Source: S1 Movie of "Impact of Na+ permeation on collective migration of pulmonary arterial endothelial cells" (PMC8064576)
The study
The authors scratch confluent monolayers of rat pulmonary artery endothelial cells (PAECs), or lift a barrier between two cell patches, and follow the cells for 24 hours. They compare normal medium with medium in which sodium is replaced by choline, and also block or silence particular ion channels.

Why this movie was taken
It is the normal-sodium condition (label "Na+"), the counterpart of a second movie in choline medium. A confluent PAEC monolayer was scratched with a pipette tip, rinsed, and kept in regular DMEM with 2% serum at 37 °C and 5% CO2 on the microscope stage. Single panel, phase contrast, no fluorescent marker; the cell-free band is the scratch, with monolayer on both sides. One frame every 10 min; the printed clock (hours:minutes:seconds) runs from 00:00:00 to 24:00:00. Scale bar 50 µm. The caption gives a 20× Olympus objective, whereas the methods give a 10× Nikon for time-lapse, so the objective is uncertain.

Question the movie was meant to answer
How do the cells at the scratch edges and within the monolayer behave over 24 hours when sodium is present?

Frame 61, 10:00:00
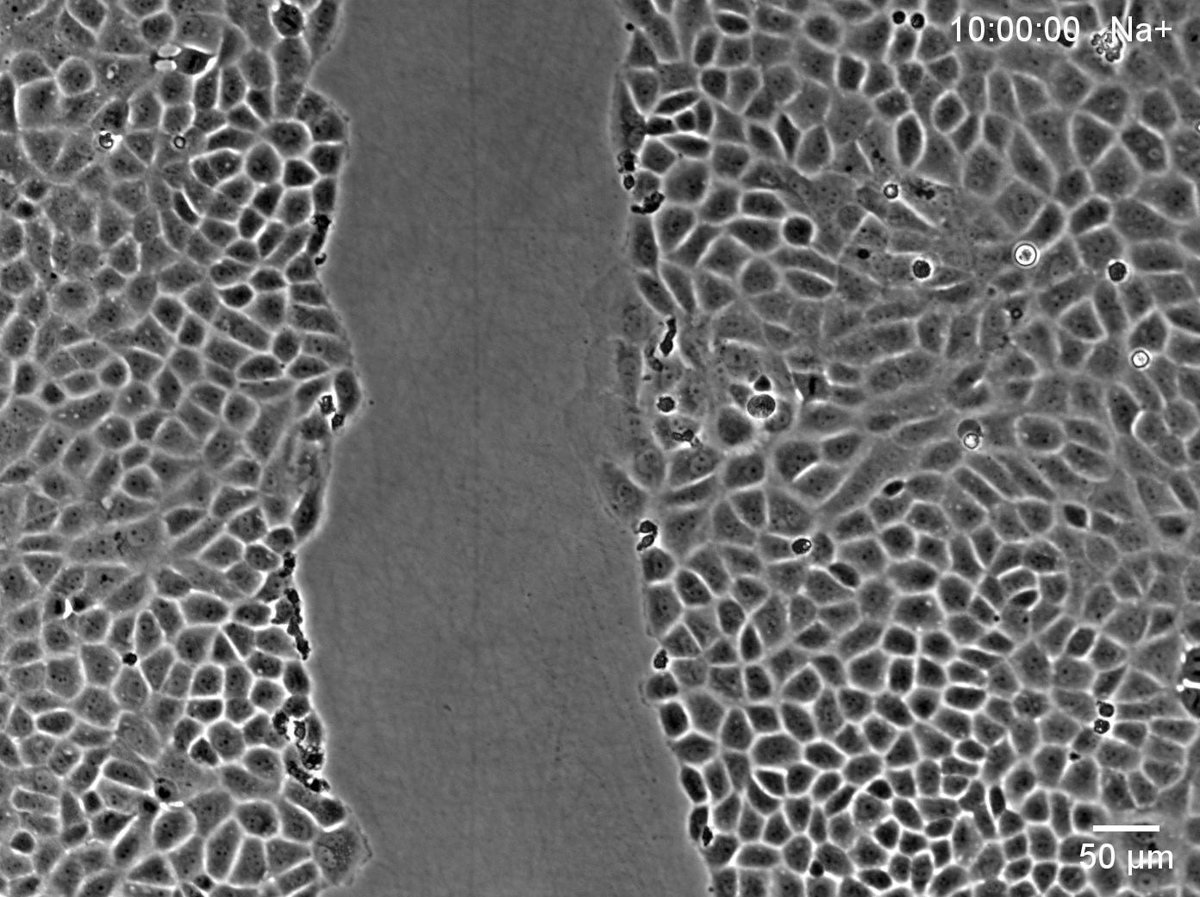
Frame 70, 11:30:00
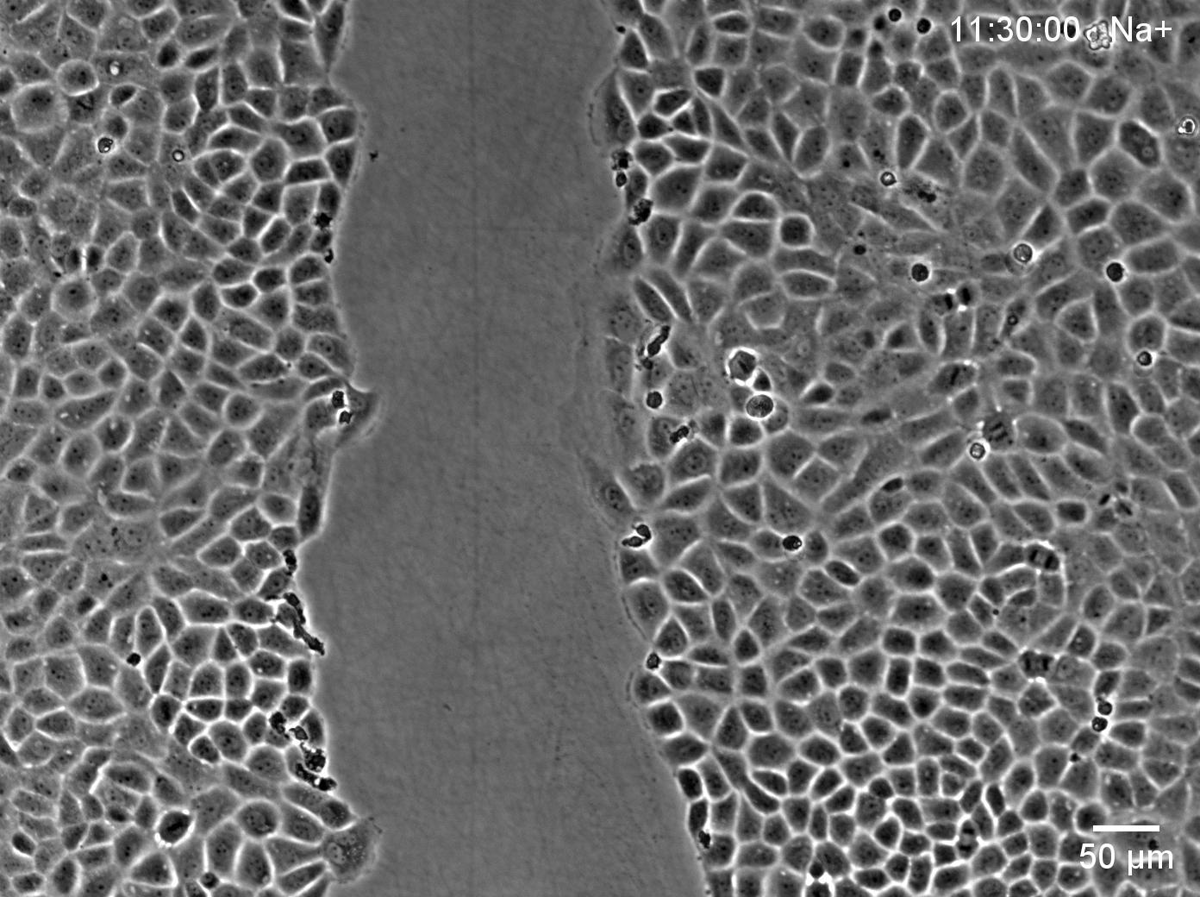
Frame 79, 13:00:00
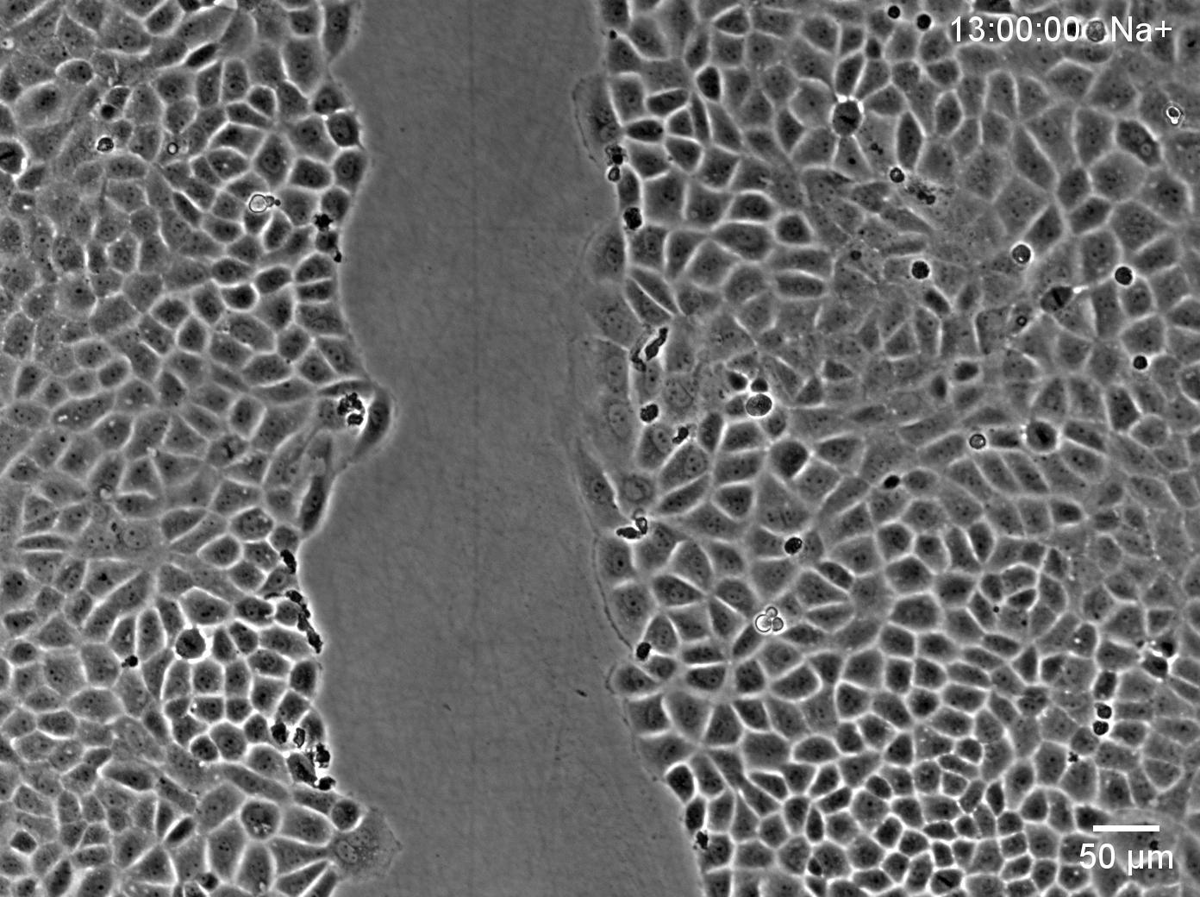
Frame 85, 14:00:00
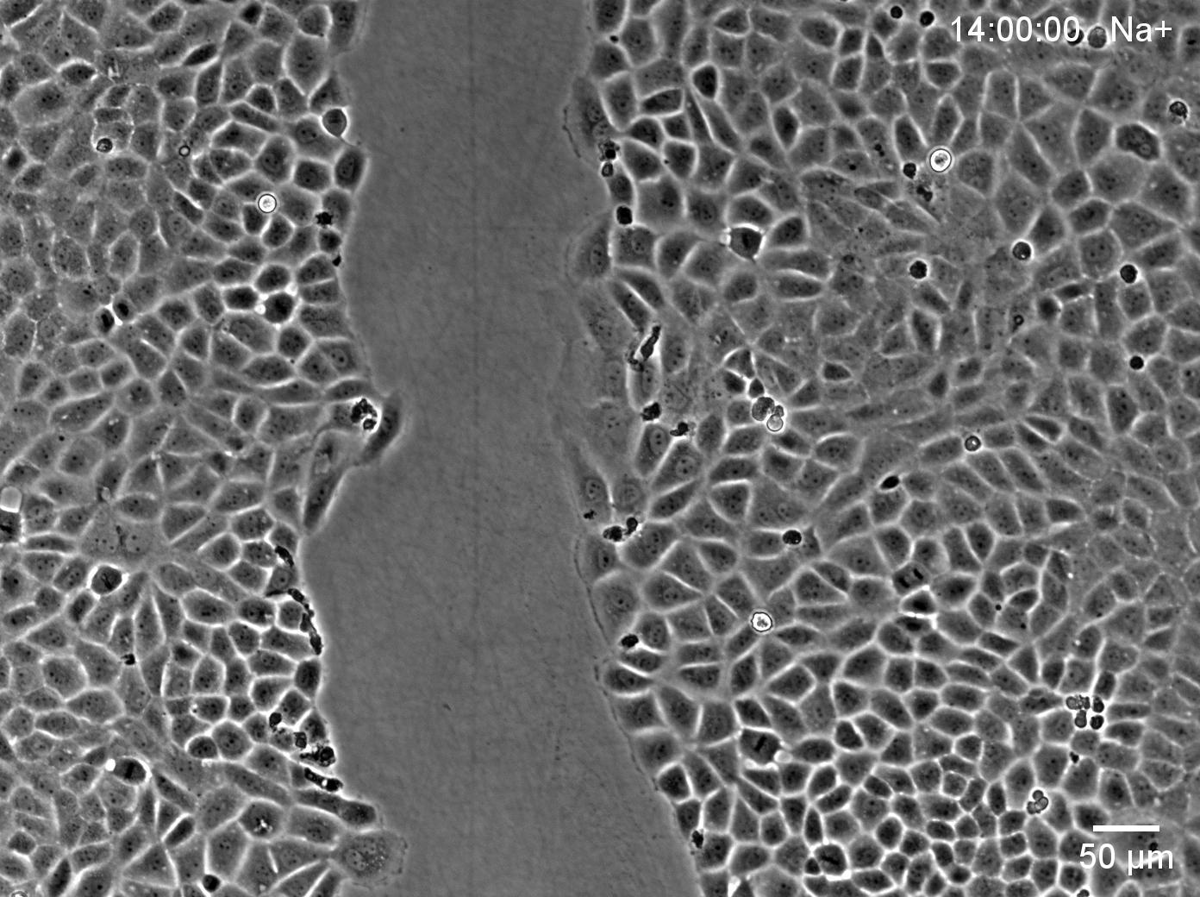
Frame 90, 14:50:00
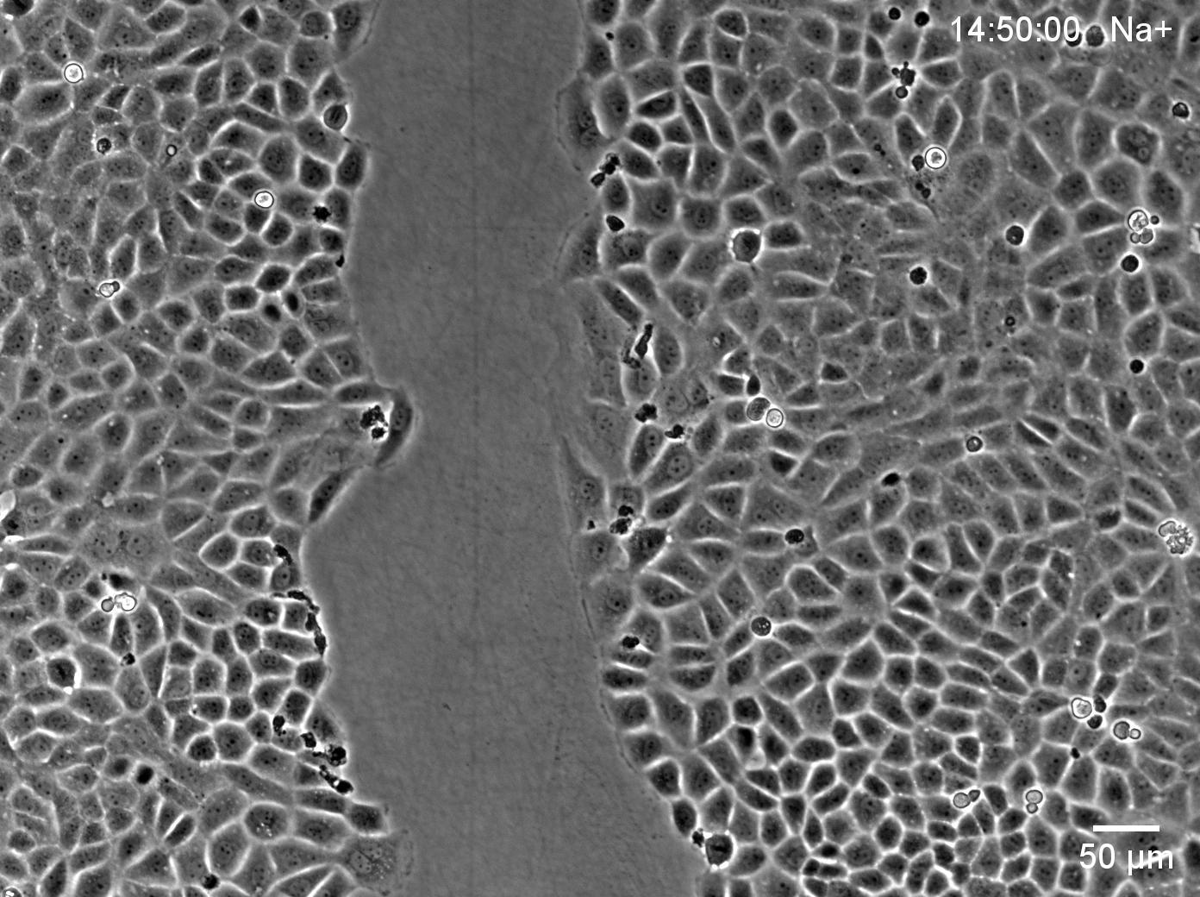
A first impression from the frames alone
Onset of movement spreads sideways along the wound edge. Seen: the whole margin is freed at 00:00, but movement starts in order. It begins beside the damaged strip by 03:10-05:20, reaches the upper compact margin by 11:30 behind a thin rim, and reaches the lowest cells only by 15:50. A simple response to a free edge would start everywhere at once. Inference: activation may pass from moving to still neighbours along the edge, by pull on shared junctions or a released signal, as a slow unjamming front. A pre-existing packing gradient with different start delays would give the same order.

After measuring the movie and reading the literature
Wound-edge cells start moving one after another
On one of four wound edges examined, tightly packed lung-artery cells sat still for hours and then about five neighbouring edge cells began moving one after another over roughly seven hours, but one film cannot show whether each was set off by its neighbour or simply waited longer.

Two tests the relay claim needs, cutting the edge and imaging signalling, cannot be run on this film, and the repeat test came out against it: of four margins examined, one shows an ordered relay. What follows is about that margin.

The scratch frees the right edge at time zero, yet it does not start together. The loosened strip beside the damage advances within 2-3 h, the next compact stretch at about 7-9 h, and the compact cells below it later and later. Kymographs show nearly flat edges kinking into steady advance at about 7, 8, 11, 12 and 15-17 h going down 200 µm. In the lowest part 4 of 4 successive steps are in order, but only 3 of 6 in the stretch above, so there is no single wave. Cell by cell, 5 of 6 neighbouring edge cells flatten and extend a lamella in turn between about 10 and 17 h; the sixth has not by 20 h. Tissue flow behind the edge agrees at modest thresholds, less at a high one. Drift is excluded; one jump of the automatic edge at 15 h is an artefact.

The cause is open. For recruitment: each start follows 12-29 µm of advance next door; still bins start more often beside moving ones on all four margins; and lower cells start later than upper cells of similar size. Against: any smooth map of delays would give the same neighbour statistics, and simulated smooth fields are often as monotonic. Packing does tighten down this margin and correlates with onset there (-0.75 at 1 h, -0.47 at 0 h), and denser parts of the left margin also start later. The first reader's refutation, onset fully predicted by starting density, is not met, but the density measure is noisy. Waiting cells show no clear drag.

Other margins restrain the claim. On the left Na+ edge, cells near a strong protrusion wait about 15 h. In choline, an advancing lobe stops at about 150 µm, and 10 of 30 and 15 of 30 edge positions never start. If neighbours recruit, they do so conditionally.

The paper, all of whose figures I opened, attributes faster migration to cells with prominent lamellipodia and shows what appears to be this margin in Fig 3A, but I found no onset along the edge. The nearest work I opened reports staggered leaders and growing territories in epithelia. What remains new is a described sequence of about five cells: real, single, and unexplained.

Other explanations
(a) Independent delays set by packing or another pre-existing gradient, no neighbour effect: about 40%. For: at 1 h cell area behind the margin falls from about 970 (y 373) to about 530 µm2 (y 600-668); area against lower-margin onset -0.75 at 1 h (-0.47 at 0 h); denser left-margin sites also start later (-0.41 to -0.58). The first, rougher count gave +0.85 to +0.88 for density at 1 h but only 0.04 to 0.30 at 0 h on the lower margin. Against: over whole margins the area relation is unstable (shift/flip null fractions 0.04-0.25) and equal areas start at different times.
(b) Chance order in a smooth field: an equally monotonic 15-bin window occurs somewhere in 17-80% of simulated fields, 3-30% at a fixed place. This overlaps (a) and removes any p value; about 5% as pure chance.
(c) Debris capping the edge, about 5%: debris stays at y about 636 and at the late left site, but debris-free cells also wait.
(d) Division releasing the lowest edge, about 3%: one edge cell divides at frames 88-92, after most starts.
(e) Drift or tracking artefact, about 2%: only the 15 h jump.

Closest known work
Nearest: PMC6110746 (opened, passages). MDCK/HaCaT margins lack lamellipodia for 30-45 min, then discrete leaders emerge, their follower territory grows to a force-transmission length (about 168 µm), then new leaders arise; also in scratches. Same: staggered starts, growing territory. Differs: pull from cells behind, phases of up to about 3 h, no cell-by-cell sideways order in the passages read. Left as new: only a described ordered start of about 5 edge cells in one endothelial margin.
PMC4109844 (opened, passages): waves of acceleration, directionality and coordination from edge into the sheet, not along it.
PMC4776176 (opened, passages): HUVEC leader cells and clusters; no onset order along the edge in passages read.
Not opened, abstracts only: PMC7235313 (polarisation wave from edge into bulk), PMC8548211 and PMC12377714 (cell-to-cell EGFR-ERK activation); PMC9818602 (density/tension jamming).
Other searches (9, 10, 22, 23, 26-28, 31) gave no closer match; one further search was refused by the limit.

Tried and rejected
First density count was swollen by over-segmented nucleoli and debris and disagreed between 0 and 1 h; replaced by watershed areas, still noisy. Mask edge in the two lowest bins after 15 h rejected. The threshold recheck in a check failed at y 568 and partly at 659 and gave 14-18 h at 636; kymographs used there. A single constant-speed wave rejected: the middle 136 µm starts nearly together. Tangential-drag test showed no clear pull. Neighbour-hazard counts were positive on all four margins but cannot separate relay from a smooth delay. Order-against-smooth-field test not decisive. Flow ordering weakens to 0.54 at the 4 µm/h threshold.

